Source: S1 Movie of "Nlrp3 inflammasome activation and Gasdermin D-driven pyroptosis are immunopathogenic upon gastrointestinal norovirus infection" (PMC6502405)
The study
The authors infect mice, and macrophages grown from mouse bone marrow, with murine norovirus (MNV-1 strain CW1) and study the innate immune and cellular responses to the virus.

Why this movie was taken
To follow the shape and membrane integrity of infected cells over time. The cells are wild-type primary bone-marrow-derived macrophages, unprimed (no TLR agonist beforehand), given live MNV. The caption gives MOI 2; the methods give MOI 5. Virus was removed after 1 hour and medium with propidium iodide added. Propidium iodide (red) is a DNA stain that cannot cross an intact plasma membrane, so it labels cells whose membrane has become permeable. Grey appears to be a transmitted-light image showing cell shape. Spinning disk confocal, 25x objective, single panel. The printed clock runs from 0 to 1440 min (24 h); the caption says one image per hour, the methods every 30 min. Whether 0 min is virus addition or the start of imaging is not stated. No scale bar is visible.

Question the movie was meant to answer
Do the shape and membrane integrity of macrophages change over 24 h with live virus, and if so when and in what way?

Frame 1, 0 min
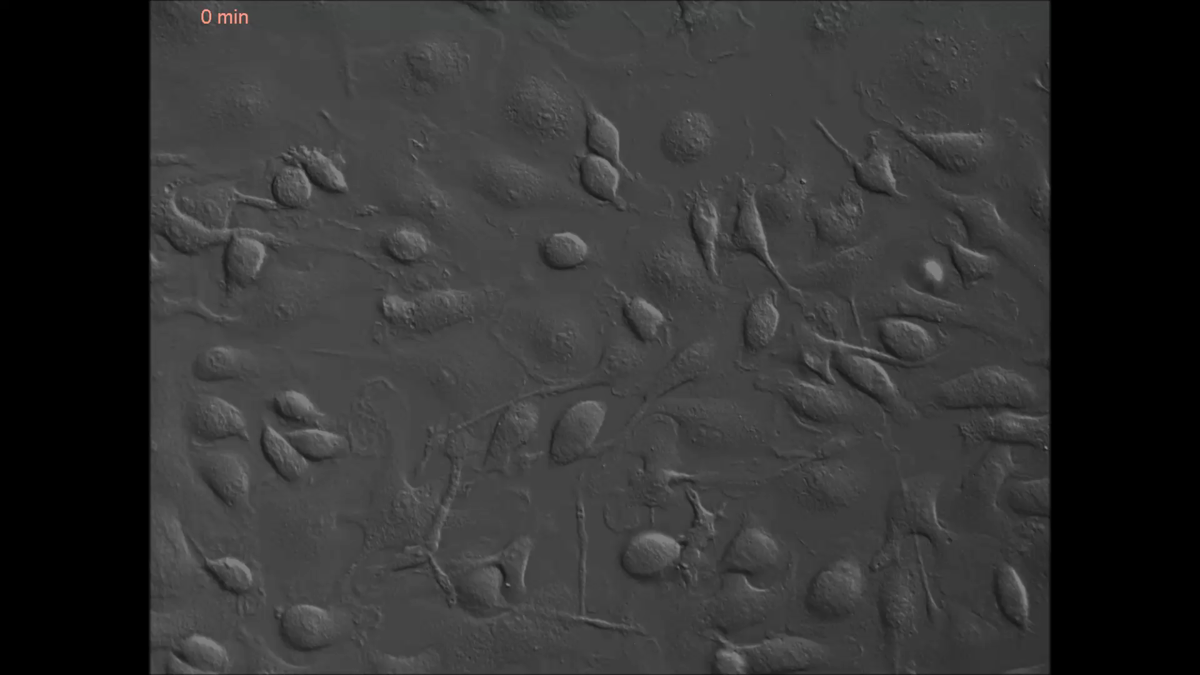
These are primary mouse macrophages, phagocytes that grip the dish through actin-rich adhesions and constantly reshape their edges to crawl and sample their surroundings. The culture is healthy and mixed: some cells lie so flat that little more than a granular central region stands out, while others are spindle-shaped with long, thin processes or compact and domed. That variety is normal for bone-marrow-derived macrophages, so a rounded cell here is not by itself a sign of infection.

From other work, murine norovirus, a non-enveloped positive-strand RNA virus, enters through the receptor CD300lf and replicates on remodelled membranes in the cytoplasm, with new virus accumulating over roughly 8 to 12 hours. Macrophages can sense viral RNA and may die as replication advances. The movie tests how: apoptosis would typically shrink and bleb cells before they leak, whereas lytic death would swell them and admit propidium iodide early. Because the cells are unprimed, they probably begin with little inflammasome machinery such as NLRP3.

No nucleus is visibly stained by propidium iodide, so plasma membranes appear intact across the field, and no cell shows clear ballooning. One small, bright, rounded body may be a loosely attached or dying cell, but it carries no dye. Any infection is still silent by these two readouts.

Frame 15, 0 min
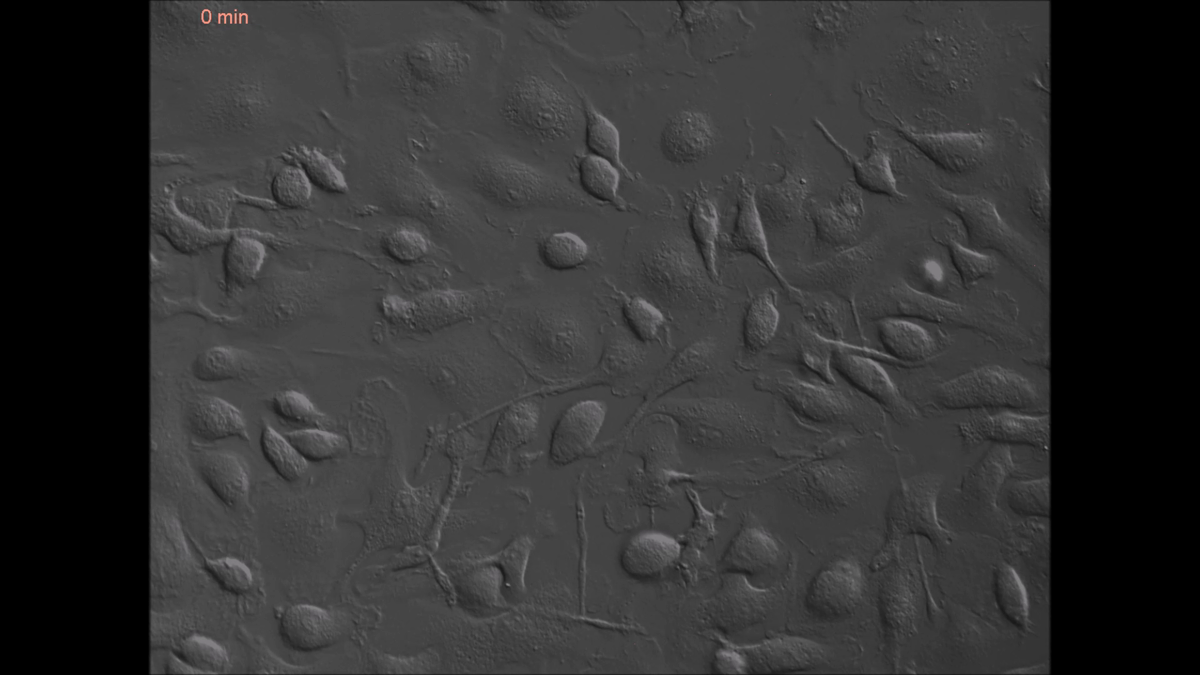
The macrophages have not visibly changed, and the clock still reads 0 min, so this is the same time point held on screen rather than a new observation. Every process, cell outline and granular centre stays where it was, and no nucleus takes up propidium iodide. The small, bright, rounded body also remains unstained.

The stillness therefore says nothing about how motile the cells are or how infection is progressing, since living macrophages would be expected to shift their edges between real time points. It only confirms the baseline: membranes that exclude the dye and a mixture of flat, spindle-shaped and domed cells, against which later rounding, swelling or dye entry can be judged. Virus may already be inside some cells, but neither cell shape nor dye entry can show that here.

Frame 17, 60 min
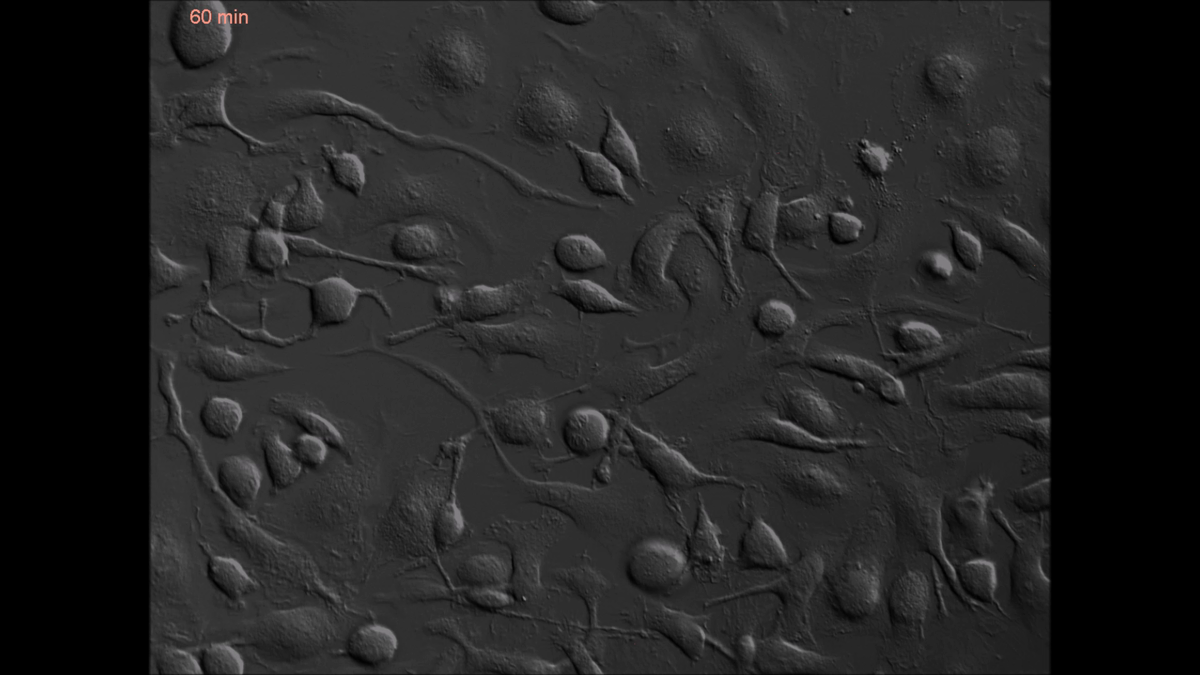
The macrophages are actively crawling and reshaping, and their membranes still exclude propidium iodide. Within an hour, long, ribbon-like processes stretch across areas that held only flat cells, and one cell near the left edge is now a compact, polygonal body with thin, curved arms. Such changes reflect actin assembly at advancing edges, with actomyosin contraction and adhesion turnover drawing in other parts.

Several cells look rounder and more domed, including some in the small cluster at the left, but others remain well spread. Sharper image contrast may exaggerate this relief. This is probably ordinary motility, or a response to the recent wash and medium change; without a mock-infected culture, an early effect of virus cannot be excluded.

Toward the upper right, where a cell with a long process stood, there is now a small, knobbly body with granular fragments around it. It may be a shrinking, blebbing cell, but it carries no dye, so lysis is not shown.

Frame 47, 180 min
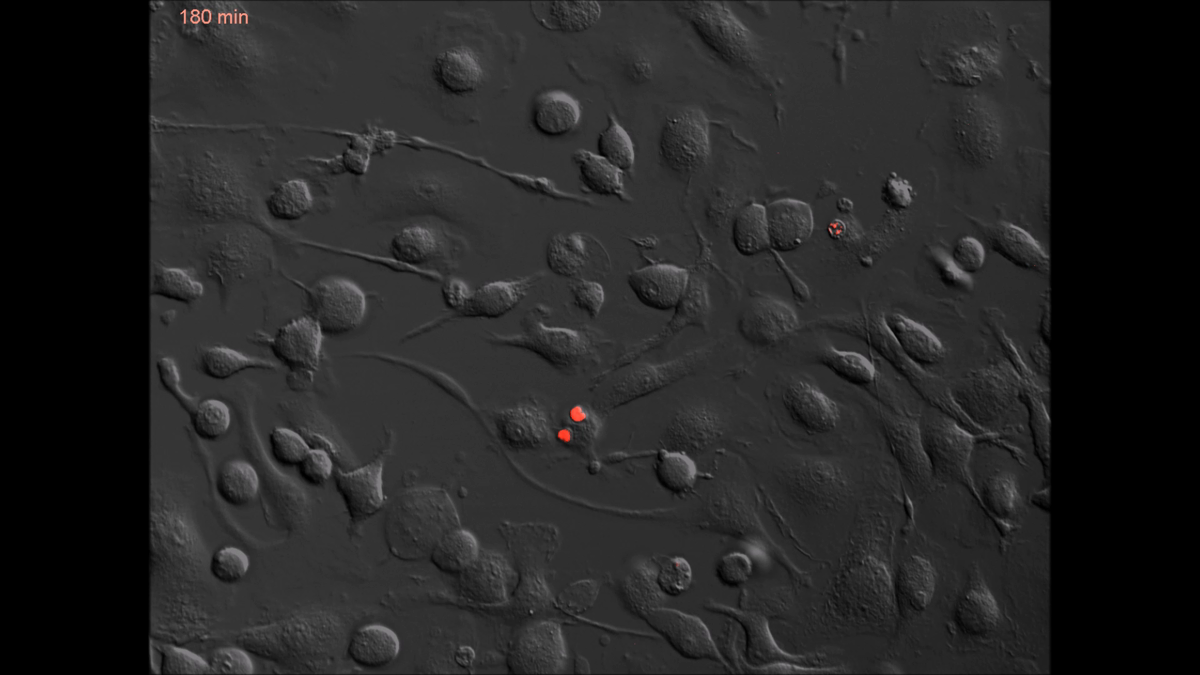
A first few macrophages are now dying, and not all in the same way. Between 60 and 120 min, a domed cell near the centre became permeable. Propidium iodide fills two compact nuclear masses in a faint, flattened remnant and is still there at 180 min, so this is lasting membrane rupture. The cell may have had two nuclei, been dividing, or broken up its nucleus.

By contrast, a rounded cell toward the upper right has given way to small bodies, one with speckled dye. That could be chromatin fragmentation followed by leakage, as in apoptosis with secondary lysis, or simply early, patchy dye entry. The knobbly body beside it still excludes dye. In the lower right of centre, a ragged, blebbed cell at 120 min is a small round body with a faint dye speck by 180 min, which favours blebbing and shrinkage before rupture.

Two other cells have smooth, thin-rimmed outlines without dye, possibly early swelling. Many more have rounded while staying intact. These deaths come before peak virus production is expected, although in a mouse macrophage line caspases were active within two hours of infection (PMC2753316), so early virus effects and background loss both remain possible.

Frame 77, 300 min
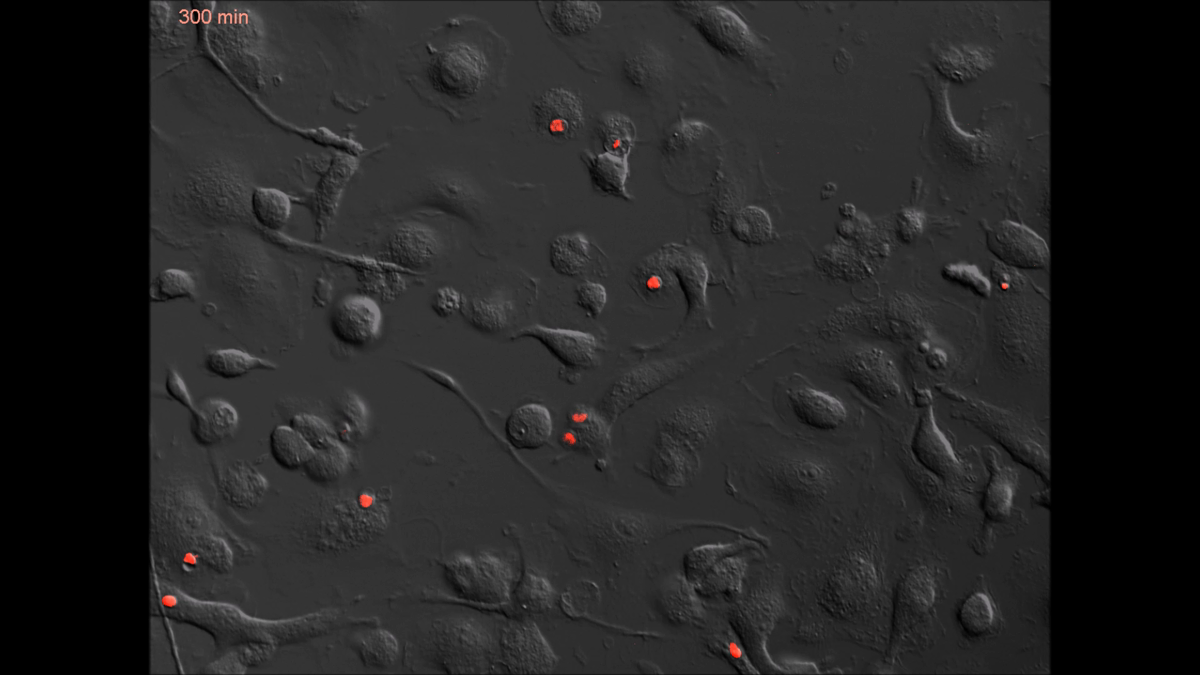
Macrophage death is now accelerating: dye-positive cells rise from three to about nine, scattered among cells that still exclude propidium iodide. Most stained nuclei are small and compact, suggesting chromatin condensation around or before rupture. In the upper centre, a spindle-shaped cell rounded up by 240 min, then shrank to a granular body with a dye speck by 300 min. That order fits apoptosis with secondary leakage better than ballooning lysis, but hourly images could miss brief swelling.

A neighbour does balloon. A smooth, oval cell at 240 min is by 300 min a thin-walled bubble with its granular contents gathered at one end, yet no dye enters. Osmotic swelling is therefore already one route of collapse, and dye alone misses it.

Some stained nuclei lie beside granular, flattened bodies, which may be remnants of the same cells or neighbours engulfing them. A stained nucleus at the right at 240 min and the earlier speckled body are no longer stained there, so clearance or detachment makes these counts underestimate deaths.

Other rounded cells flatten into granular discs without dye, which could be respreading or unstained collapse. Viral replication could explain the rise, but background loss remains possible.

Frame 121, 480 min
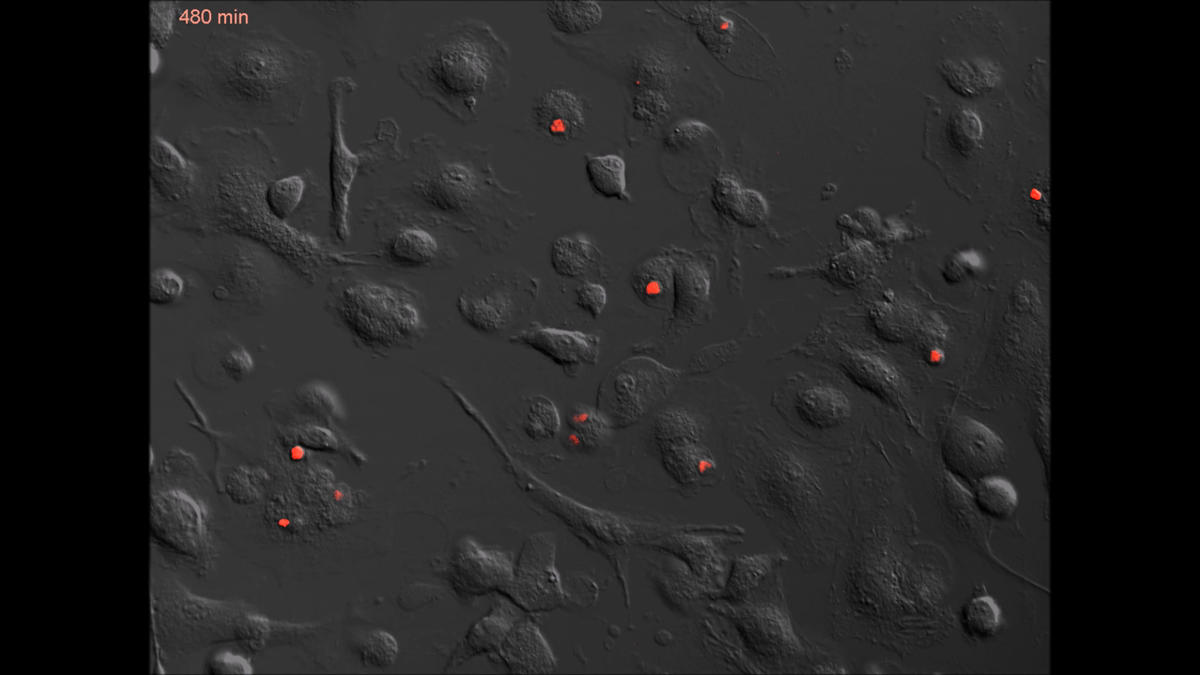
Macrophages keep dying, but the number of dye-positive sites climbs only from about 11 to 15 at 360 min and then eases to about 12, because new permeable cells appear as older stained remnants disappear. In the upper centre, a compact stained mass lying on a flat macrophage at 360 min breaks into smaller pieces by 420 min and is only a speck near a granular ball on that cell by 480 min. Persisting nuclei nearby dim by only about 10 to 20 per cent an hour, so this near-total loss is probably real. The flat macrophage has most likely engulfed and digested the corpse, though DNA breakdown could also remove the signal. At the lower left, a growing granular heap likewise gathers stained fragments that shrink to specks.

Some deaths look lytic. Near the top, a smooth spindle-shaped cell at 420 min becomes, within an hour, a granular body with a dye speck and a wide, thin outline, suggesting ballooned membrane around collapsed contents. A pear-shaped cell at the left takes on a similar outline around a small, compact body without dye. The unstained bubble in the upper centre simply persists. Shrinkage and ballooning thus both occur, possibly as secondary lysis after apoptosis. Viral replication is plausible by now, but many cells remain intact.

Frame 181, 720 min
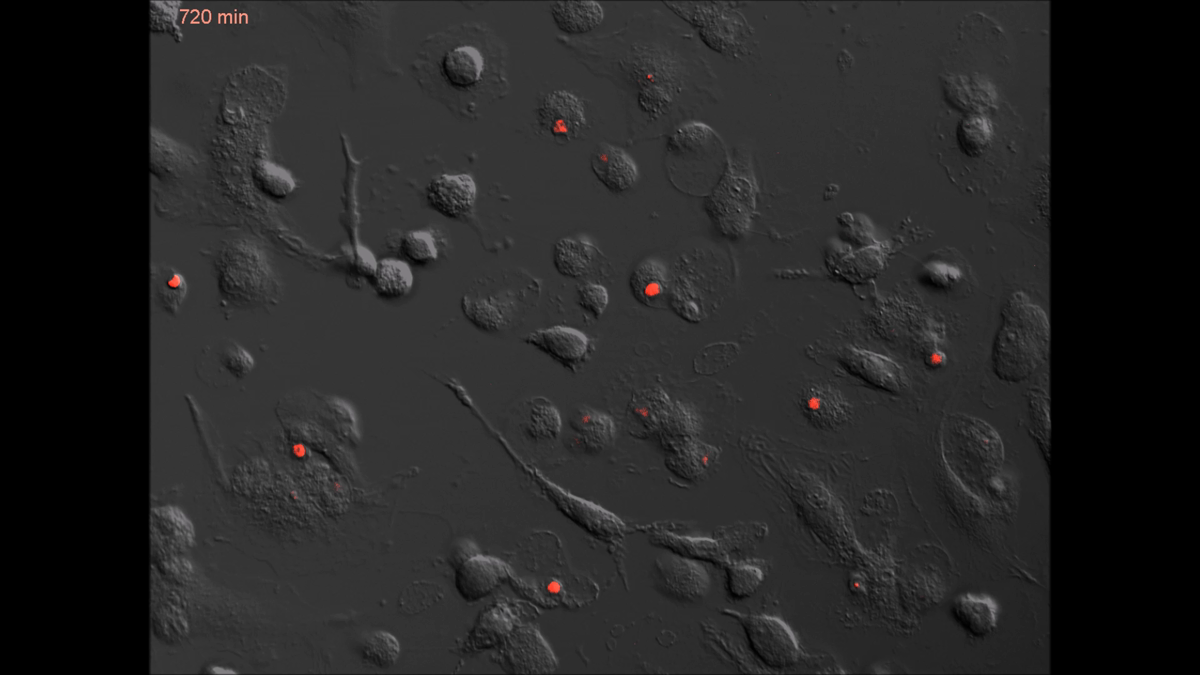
The macrophages are now contracting more widely, while clearly stained new nuclei appear more slowly, at about one to three an hour against four to six an hour around 240 to 360 min. Two broad, granular cells on the left and upper left pull in their margins. Each passes through a spiky or knobbly stage (one at 600 min, the other at 660 min), then becomes a compact dome that still excludes propidium iodide. Actomyosin contraction and loss of adhesions probably drive this; apoptosis is possible, but reversible rounding is not excluded.

Several deaths are plainly ballooning. Near the centre, a spindle-shaped cell that had become a smooth oval by 480 min is by 540 min a thin-walled ghost with a stained nucleus, and a cell in the lower centre does the same. In the upper centre, an angular cell rounds up, gains a smooth, thin rim by 600 min and stains brightly at 660 min, so swelling is seen before dye entry. A smooth oval near it becomes a broad ghost by 720 min, almost without dye. By contrast, a cell at the left edge shrinks by 600 min around a condensed, crescent-shaped, stained nucleus, as expected when apoptosis ends in leakage.

Older stained nuclei all look dimmer at 720 min, so fading then is not evidence of DNA loss. The timing suits viral replication, but without mock-infected cells the cause remains open.

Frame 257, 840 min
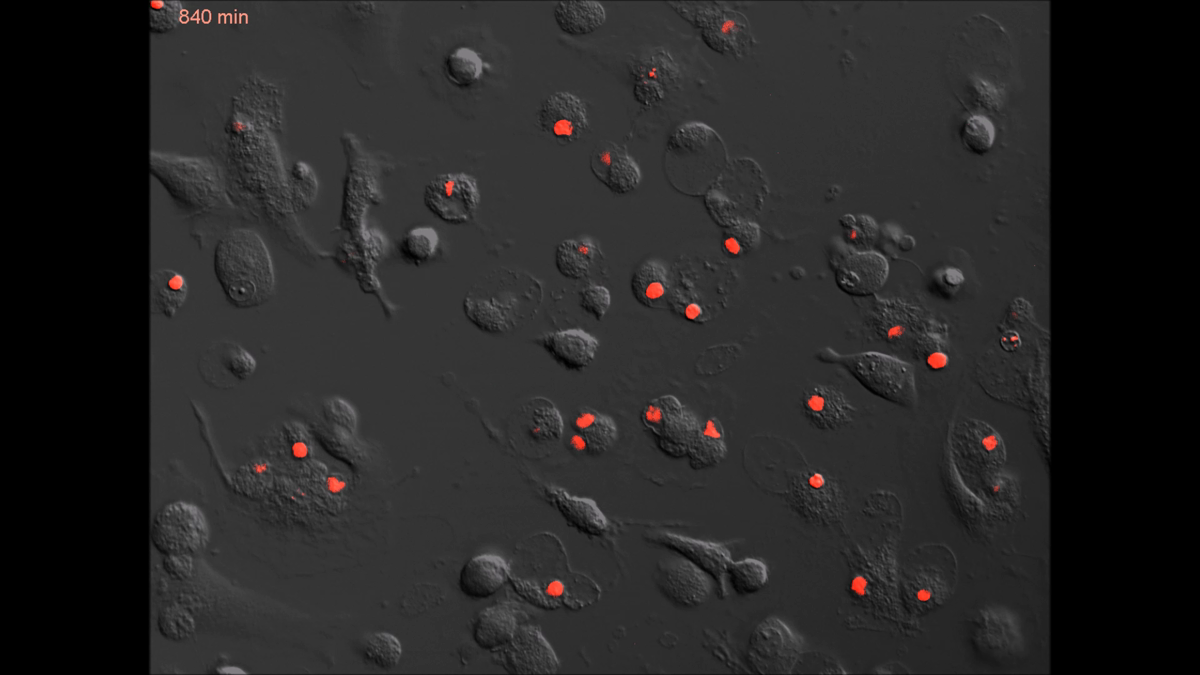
The macrophages keep losing membrane integrity at a modest pace, and ballooning now accompanies rupture clearly. Dye-positive sites appear to double, from 16 to about 35, but at an unchanged 720 min clock all persisting nuclei brighten about threefold, and again about twofold at 840 min, so much of that rise is dye display revealing faint, older deaths. Only about four or five nuclei stain for the first time with a matching change in cell shape.

In the lower right, a spread, spindle-shaped cell frays into a ragged, knobbly sheet by 750 min. By 780 min its body has collapsed, a thin membrane bubble surrounds part of it and propidium iodide is entering; by 810 min its compact nucleus stains strongly. In the upper centre, a granular cell shows a similar bubble, with a stained nucleus at its base by 810 to 840 min. In other macrophages, gasdermin pores can cause such leakage and swelling, but the shrunken nuclei also fit apoptosis ending in secondary lysis.

A contracted, knobbly dome in the upper left lets in dye from 780 min, so this contraction led to rupture. Elsewhere, some cells respread, and a long central cell retracts its process while excluding dye. Several ghosts that were almost unstained now show compact stained nuclei, so faint dye entry had been missed rather than absent in those cells.

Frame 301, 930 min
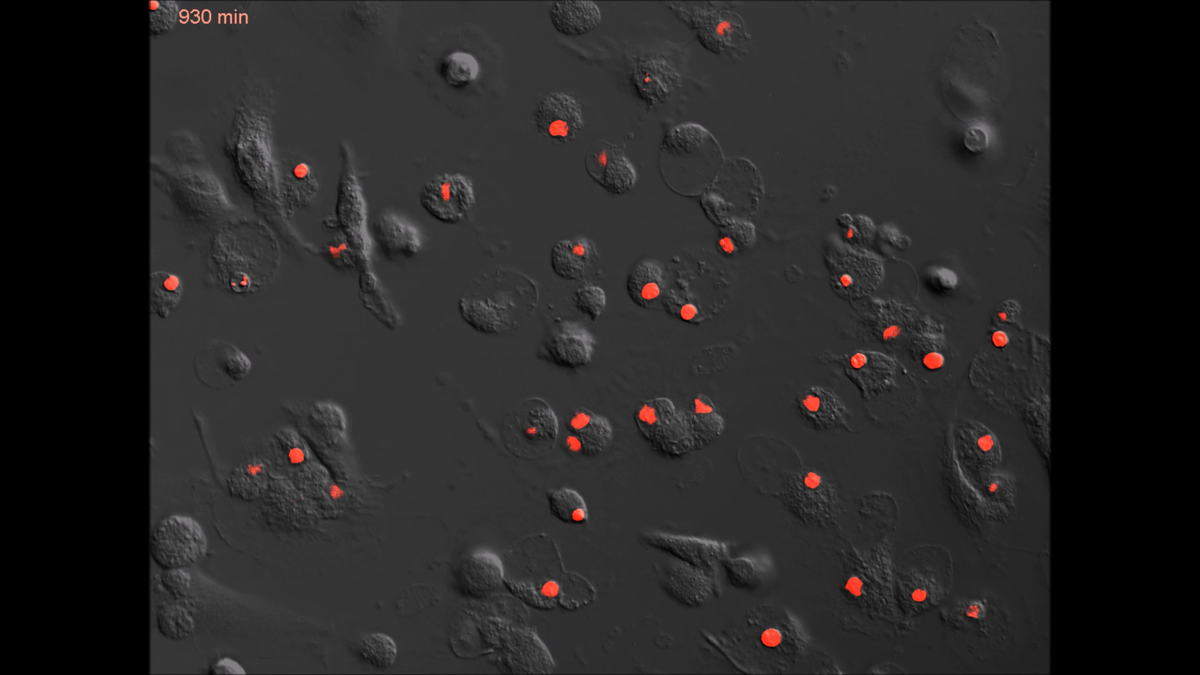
Membrane rupture is now spreading faster through the remaining macrophages, with dye-positive sites rising from roughly 30 to nearly 40. At least seven nuclei stain for the first time within 90 min while older nuclei barely brighten, so the rise is real, and in individual cells it is abrupt. On the right, a spindle-shaped cell draws in its tail and becomes a smooth, vacuole-bearing oval by 900 min. By 930 min its body has collapsed around a compact, stained nucleus and a thin membrane bubble bulges from it. A smooth oval cell at the left likewise becomes a broad, granular ghost between 870 and 900 min. This probably reflects osmotic swelling once the membrane leaks, through gasdermin pores or secondary lysis.

The end stage varies: a spindle-shaped cell below the centre contracts to a compact body by 870 min and stains by 900 min without a visible bubble, closer to apoptosis-like shrinkage.

At the right edge, a speckled nucleus at 840 min fills with dye by 870 min, so speckles can mark early entry rather than chromatin fragmentation. Most stained corpses persist, suggesting that little clearance is occurring.

